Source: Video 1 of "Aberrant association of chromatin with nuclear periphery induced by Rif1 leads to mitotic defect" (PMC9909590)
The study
The authors work with Schizosaccharomyces pombe and ask how Rif1, a regulator of replication timing that also binds telomeres, affects chromatin and the cell cycle, largely by overexpressing it.

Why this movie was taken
It follows Rif1 at its normal level, without overexpression. Cells carry Rif1-mKO2 (fluorescent protein inserted inside Rif1) and Taz1-EGFP (a telomere-binding protein), both at their endogenous loci. The strain listed also carries nda3-KM311. Spinning-disk imaging, 41 planes 0.2 µm apart, every 2 min for 2 h, deconvolved and shown as maximum projections. One panel with a grid frame; scale bar appears to read 7 µm. Cell outlines are not shown. Unsure: the caption says Rif1-mKO2, described as red, but this file is green, the colour given for Taz1-EGFP in Video 2, so the channel may be recoloured or swapped. The small printed clock seems to advance about 1 s per frame, which does not match the stated 2 min interval.

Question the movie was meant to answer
Where is the tagged protein in the cells, and how does its signal behave over time?

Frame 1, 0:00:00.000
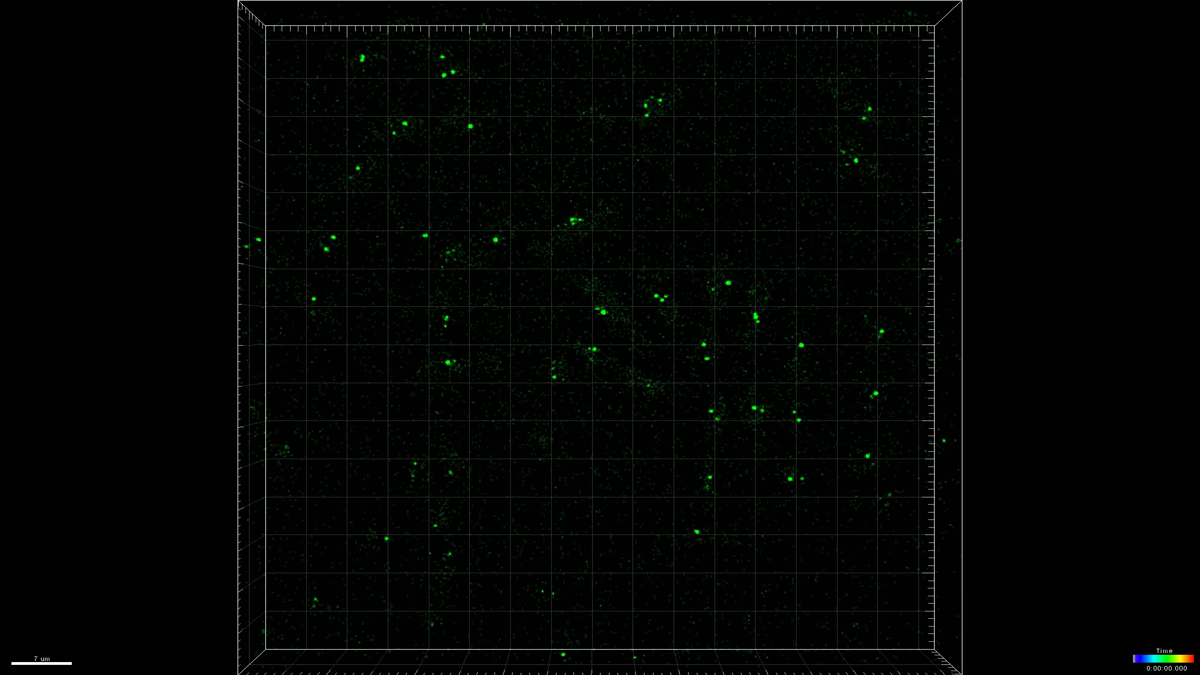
Each fission yeast nucleus here carries its tagged telomere protein in a few compact foci, as expected if chromosome ends are gathered into clusters. A haploid cell has three chromosomes and so six telomeres; in other work, Taz1-GFP marks them in interphase as one to three foci at the nuclear periphery (PMC10662949). Taz1 binds the double-stranded telomeric repeats directly and recruits Rif1, which helps restrain telomere elongation. Rif1 also binds chromosome arms near late-firing origins, where it brings in PP1 phosphatase to oppose the kinase that triggers origin firing. The movie asks where the protein sits at its normal level and whether those sites persist.

Most groups contain one to three foci, usually within about 2 µm of one another, which fits inside a single nucleus. Unequal brightness probably reflects different numbers of telomeres or bound molecules per cluster. One group has about four foci, perhaps from looser clustering or neighbouring nuclei. The protein is most likely Taz1-EGFP rather than Rif1-mKO2: the companion merged movie shows this same signal in the colour given for Taz1, while the partner channel forms a haze through each nucleus, as expected of arm-bound Rif1. The nda3-KM311 tubulin mutation blocks mitosis only in the cold, and nothing here shows an arrest.

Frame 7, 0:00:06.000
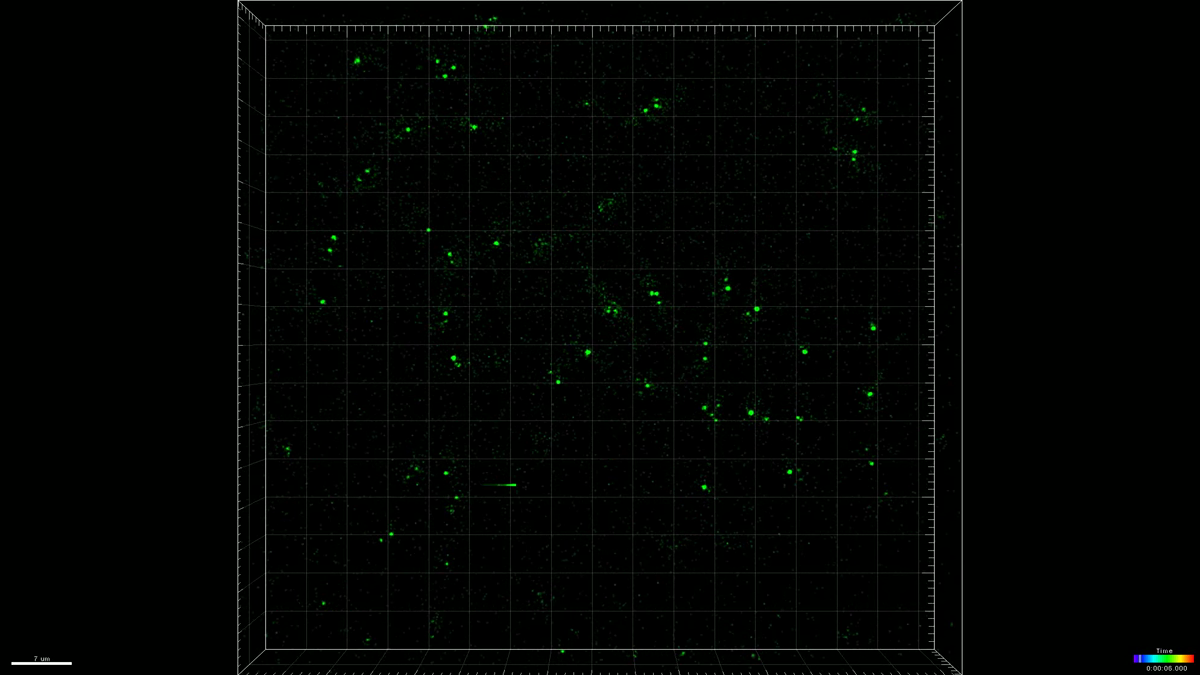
At least one cell appears to go through anaphase, while most nuclei keep their telomere foci. Near the middle of the field, a tight trio of foci dims and breaks into weak speckles, which then draw out along one line into two patches about 8-9 µm apart. That is too far for one interphase nucleus but fits sister chromosome sets carried apart by the elongating spindle. At the stated interval this took about 12 minutes, a plausible pace for fission yeast anaphase. It also supports the earlier reading that nda3-KM311 is not imposing an arrest here.

The dimming is probably telomeres dispersing rather than the protein leaving: the peak brightness falls, yet the signal summed over the two patches is no lower than in the original nucleus. In other work, Taz1-GFP foci rise from one to as many as six by metaphase and beyond six as sister telomeres part in anaphase (PMC10662949). Bleaching is unlikely, as neighbouring foci stay bright. A nucleus lower in the field similarly fades into speckle, and one just below the dividing cell now shows several weaker foci, perhaps entering mitosis. Elsewhere, foci shift and merge or resolve within about a nuclear diameter, as mobile interphase clusters would. Two initially faint groups brighten, possibly telomeres reclustering after division.

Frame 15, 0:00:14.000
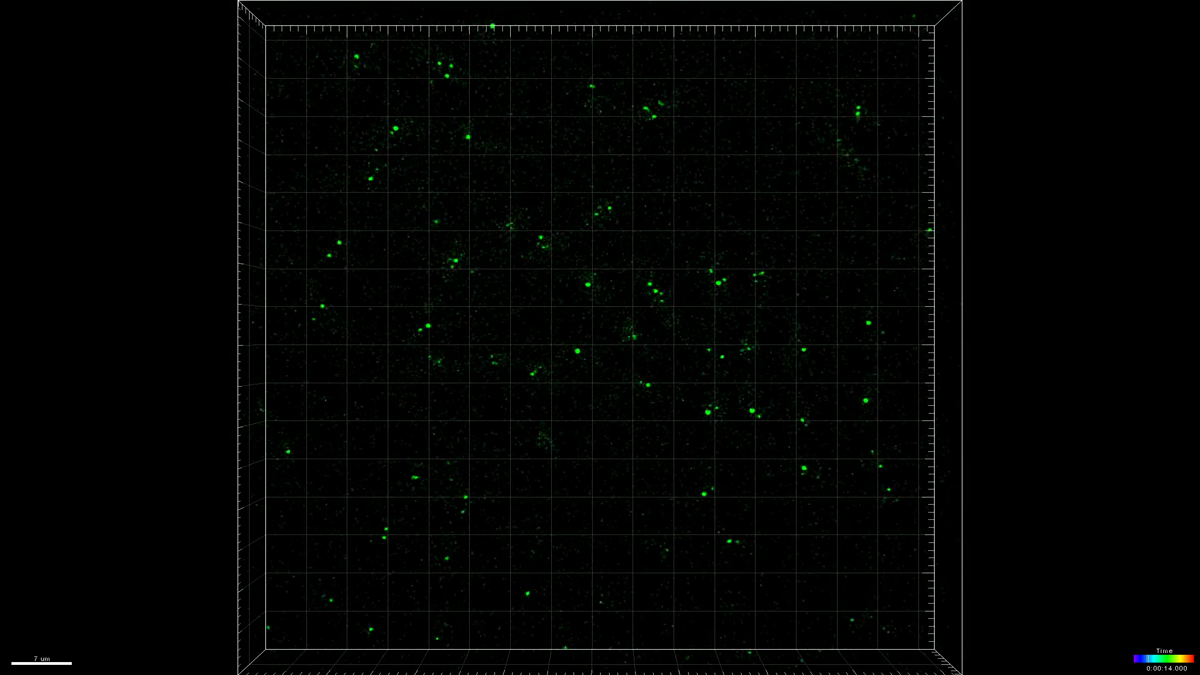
Mitosis now has a repeatable pattern here: telomere foci break up, sister sets separate, and compact foci then return. The cell already in anaphase has completed this, since both of its speckled patches have regained small foci, probably as telomeres recluster in the daughter nuclei. The neighbour just below, suspected of entering mitosis, has split into two sets about 8 µm apart, confirming that reading.

Two more nuclei follow. One to the right, with a bright focus, first breaks into about eight or nine weaker foci, then a stretched line, then two groups about 8-9 µm apart. More than six foci means that some sister telomeres have already come apart. Another to the left breaks into weak foci and separates to about 6-7 µm, its spindle perhaps still elongating. At 2 min per frame, separation takes only a few minutes, while refocusing is slower and uneven between sisters.

Near the upper right, a pair fades into speckle, perhaps starting mitosis. Other nuclei stay bright, so the loss of compact foci follows each cell's own cycle. As in the first division, the neighbour's two sets together carry at least as much signal as its undivided nucleus, which points to declustering more than protein release.

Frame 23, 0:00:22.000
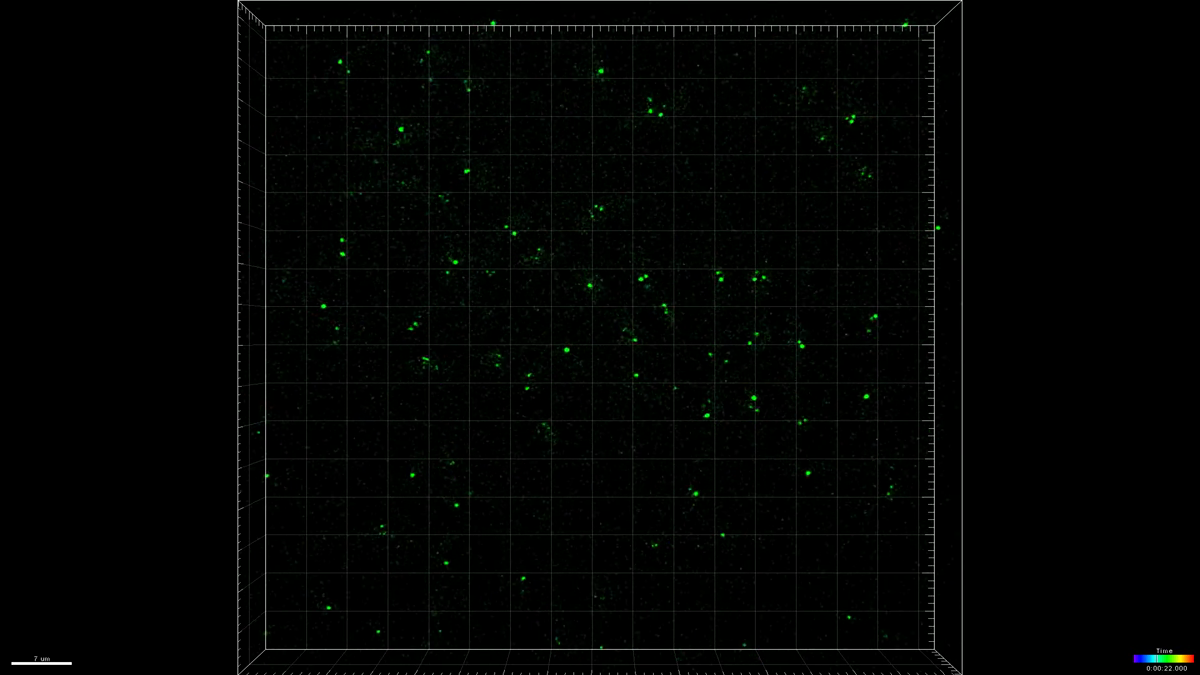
Telomere clusters keep cycling with each cell's own division, and this interval adds fresh entries and clearer recoveries. The nucleus near the upper right, suspected of entering mitosis, has drawn its speckle out into separated weak sets about 6-7 µm apart, supporting that reading. Near the upper left, a bright trio scatters into weak foci and two sets about 6 µm apart, probably anaphase. A nucleus just below it loses its focus to speckle.

Recovery goes the other way: a speckled nucleus left of centre gathers into two bright foci over about 16 minutes at the stated interval, as expected if telomeres recluster.

A central chain of foci divides between one frame and the next: three foci become five or more in a line, part abruptly into two sets about 4 µm apart, reach about 6.5 µm, then close to about 4.4 µm. The Rif1 haze in the companion channel splits in the same frame, so these are probably sister nuclei rather than neighbours. Their foci stay compact and fairly bright, so complete fading is not obligatory in mitosis, which qualifies the earlier "repeatable pattern". The return could be daughter nuclei recentring after spindle disassembly.

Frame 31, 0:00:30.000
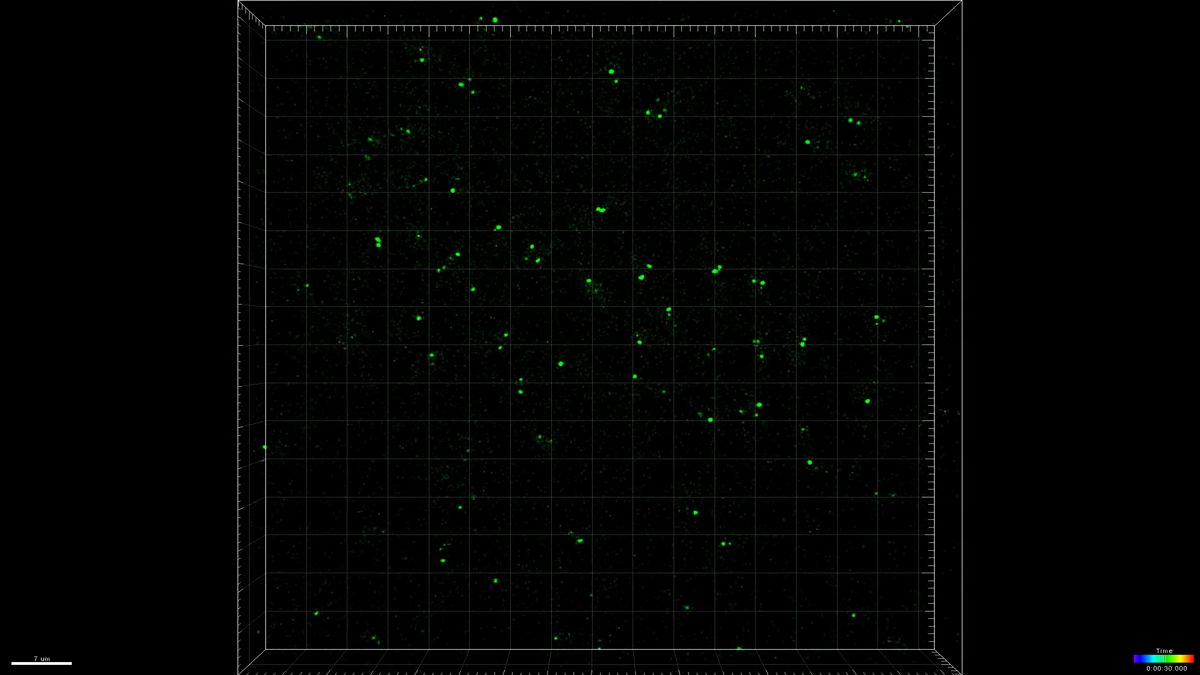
Recovery after division is the main change now: several nuclei rebuild telomere clusters while at least one loses them. The two sister sets near the upper left, read earlier as anaphase, each regain a bright focus while staying about 6 µm apart, which supports that reading. Left of centre, other speckled nuclei condense into one or two clear foci. The weak sets near the upper right recover unequally: one has gathered into a single bright focus, the other keeps weaker, scattered foci. Probably, reclustering restarts independently in each daughter nucleus.

Below the recovering sisters, a nucleus keeps its bright focus for most of the interval, then scatters within about two frames, leaving weak foci about 4-5 µm apart, probably early anaphase. Loss is again faster than the gradual recovery.

Some foci near the left edge jump about 6 µm between neighbouring frames while nearby nuclei stay put, so whole cells are probably shifting.

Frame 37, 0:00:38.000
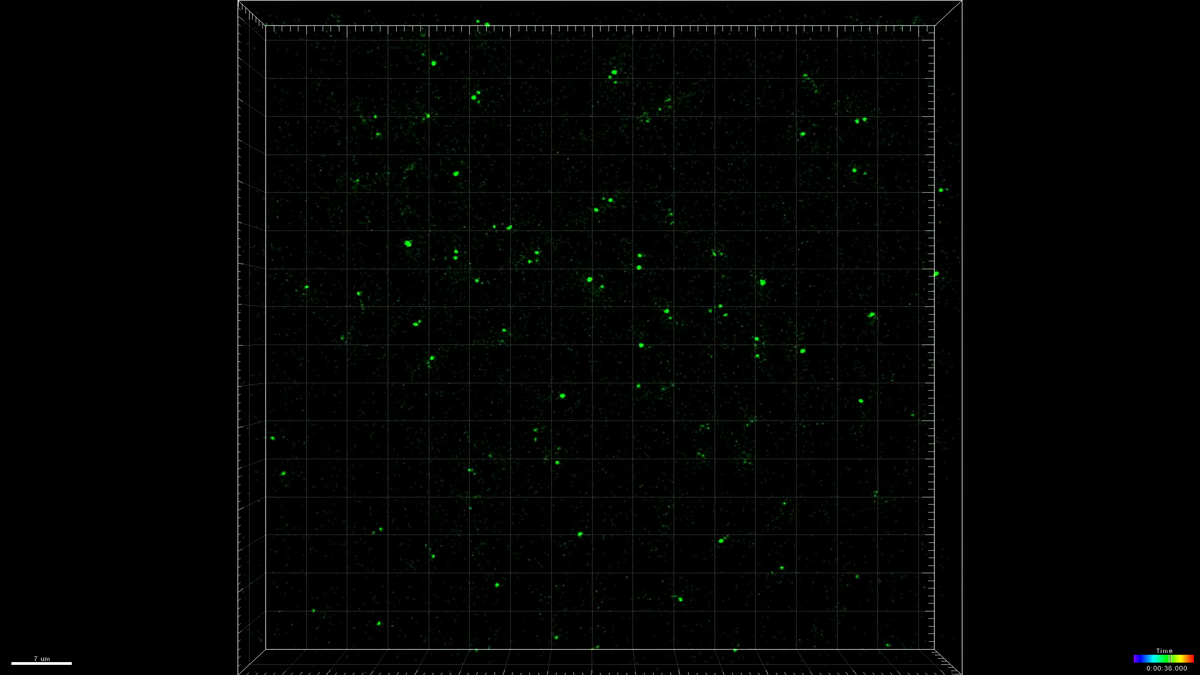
Several more nuclei give up their compact telomere foci and enter division. Right of centre, a bright nucleus scatters into weak foci, then resolves within a few frames into two dim sets about 7 µm apart, consistent with anaphase. Below it, two neighbouring nuclei fade almost together, and each becomes two weak patches about 3-5 µm apart, probably early anaphase. They may be sister cells from the last division, which would explain the shared timing, but without outlines this is a guess. Near the top, a trio resolves more gradually into five or more foci within one nucleus, which briefly regather before stretching into a faint line about 4 µm long, as expected if telomeres decluster before the sisters are pulled apart.

Other nuclei recover. A speckled central nucleus now has a bright focus and a weaker companion, and a faint one at the upper right has regained a strong focus, consistent with reclustering. Another central pair separates to about 2 µm without dimming, so telomere clusters can move apart without the dispersal seen at mitosis.

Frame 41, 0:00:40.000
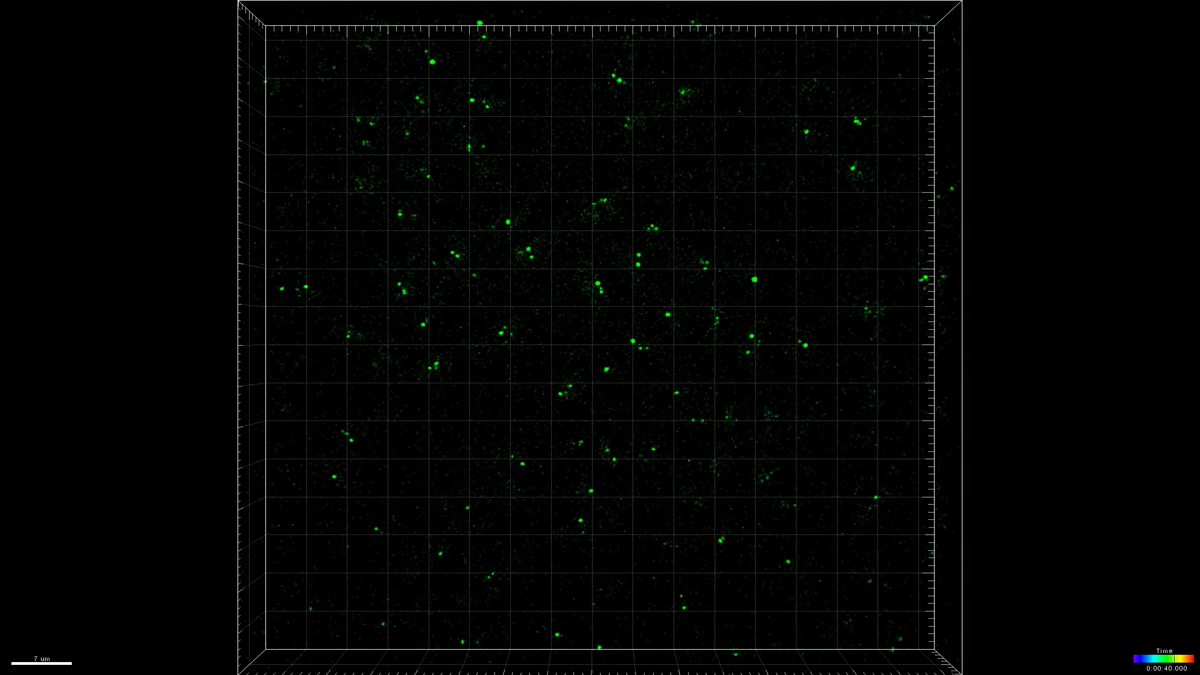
Division continues nucleus by nucleus, and several earlier calls are now supported. The trio near the top that had stretched into a line has become two sets about 7-8 µm apart, one with a small focus again. The two neighbouring nuclei right of centre have moved their weak patches to about 6-7 µm, consistent with spindles still elongating.

A bright nucleus left of centre loosens into three or four foci over about 6 minutes at the stated interval, then abruptly resolves into two sets about 8 µm apart while neighbours barely move. Its foci weaken but stay distinct, so telomeres can decluster while each keeps visible tagged protein.

A bright focus at the far right scatters into speckle, perhaps entering mitosis. An upper-central pair resolves into about four weaker foci, but they stay within roughly 2 µm, so this may be loosening within an interphase nucleus rather than mitotic entry. Just right of that pair, a speckled nucleus instead gathers clearer foci, consistent with reclustering. Foci near the left edge shift by several micrometres, probably as cells move.

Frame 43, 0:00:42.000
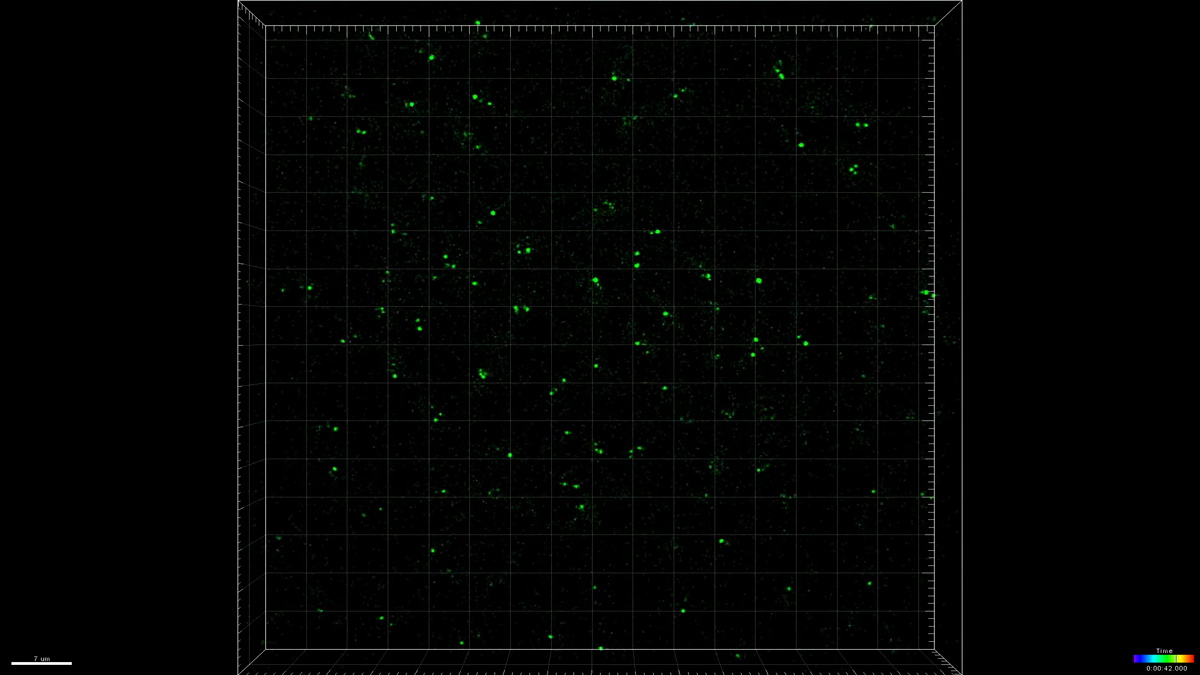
Most nuclei keep their compact telomere foci over these two frames (about 4 minutes), and the clearest changes fit reclustering after division and cells moving. Upper centre, the nucleus that was gathering clearer foci goes from three to one bright focus with a weak companion, supporting recovery. The scattered nucleus to its left still has only weak foci and no separated sister sets, so its mitotic entry remains unconfirmed. Of two weak sets right of centre, one gains a bright focus while the other stays faint; if they are sisters, this again suggests independent recovery.

A central pair merges, then resolves to about 1.4 µm without lasting dimming, as expected of mobile interphase clusters.

Left of centre, two sets of foci jump between adjacent frames, changing orientation but staying about 9 µm apart. This probably reflects two sister nuclei carried along as one cell turns, although identities are uncertain after such a jump. At the far right, the scattered nucleus leaves only faint points, too weak to call anaphase.

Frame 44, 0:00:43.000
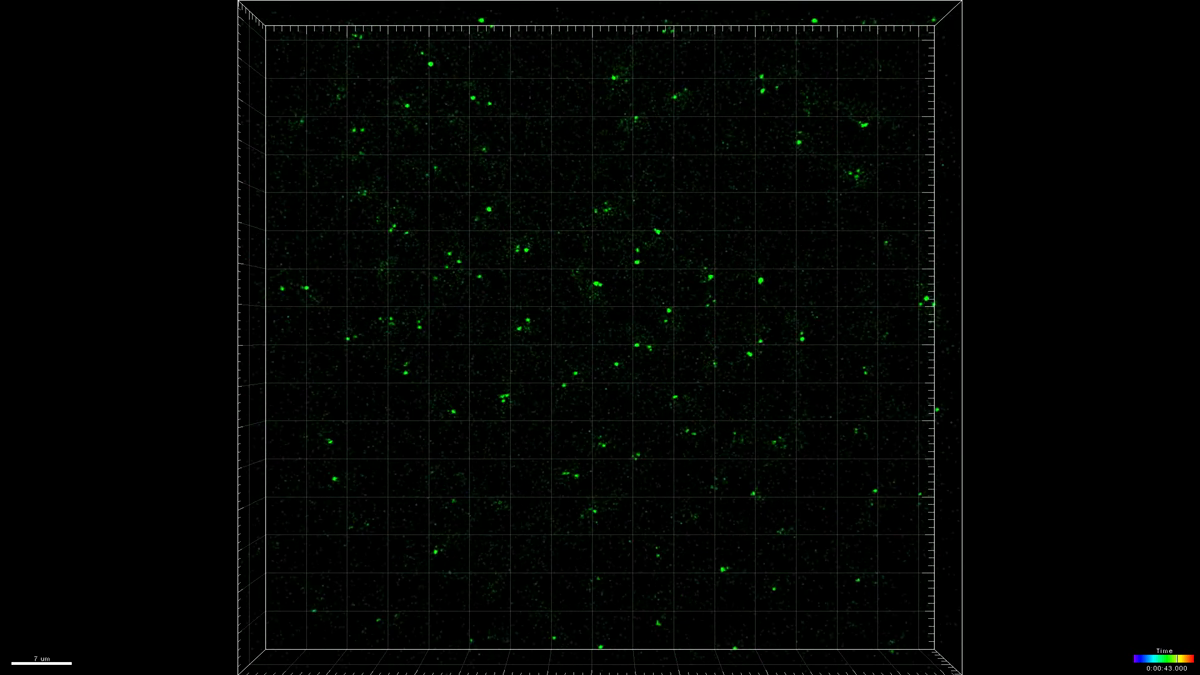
Most telomere clusters stay compact over this single step, and the largest displacements fit whole cells shifting. In the lower half of the field, several groups move 2-4 µm in differing directions while many nuclei above barely move, which argues against uniform stage drift. A tight trio left of centre travels about 3-4 µm as a group, and a pair above it moves about 2 µm while turning, as expected if nuclei are carried along with their cells.

Near the top, one daughter of the recent division there, which was mostly speckle, regains one clear focus, consistent with telomeres reclustering. The scattered upper-central nucleus still has several weak foci and no separated sister sets, so anaphase there remains unconfirmed. Faint speckle rises across the whole field in this frame, even between nuclei, so it says nothing about released protein.

One lone focus below the trio is no longer identifiable, with no stretched or paired set nearby. With neighbours moving this much, its cell may have shifted, so its loss cannot be called mitotic.

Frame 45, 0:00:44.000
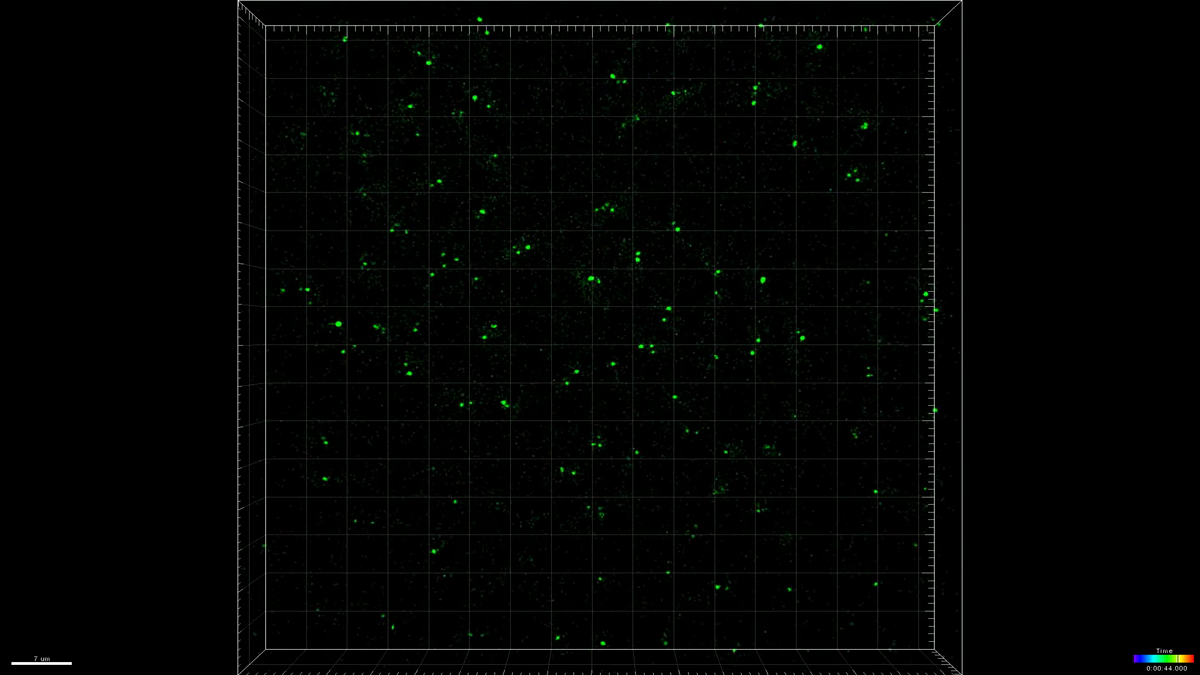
Most nuclei keep compact telomere clusters over this step (2 min at the stated interval), while cells continue to shift unevenly. A central-left pair moves about 4 µm together, whereas the pair to its upper right barely moves, as expected if whole nuclei are carried with their cells.

A few clusters change in ways that movement alone does not explain. Near the upper centre, the daughter nucleus that had just regained a clear focus shows two weaker ones about 1.5-2 µm apart. Its division was only about 16 minutes ago, so a second mitotic entry is unlikely; new clusters are probably still merging and resolving. The scattered nucleus below it now shows about four distinct foci along a roughly 2 µm span, but still no separated sister sets, so anaphase remains unconfirmed. Toward the upper left, two weakly marked nuclei show clearer foci, consistent with reclustering.

An unusually bright focus appears abruptly near the left edge without a visible speckled precursor. Given the gradual recoveries seen earlier, a cell shifting into view is more likely than sudden reassembly.

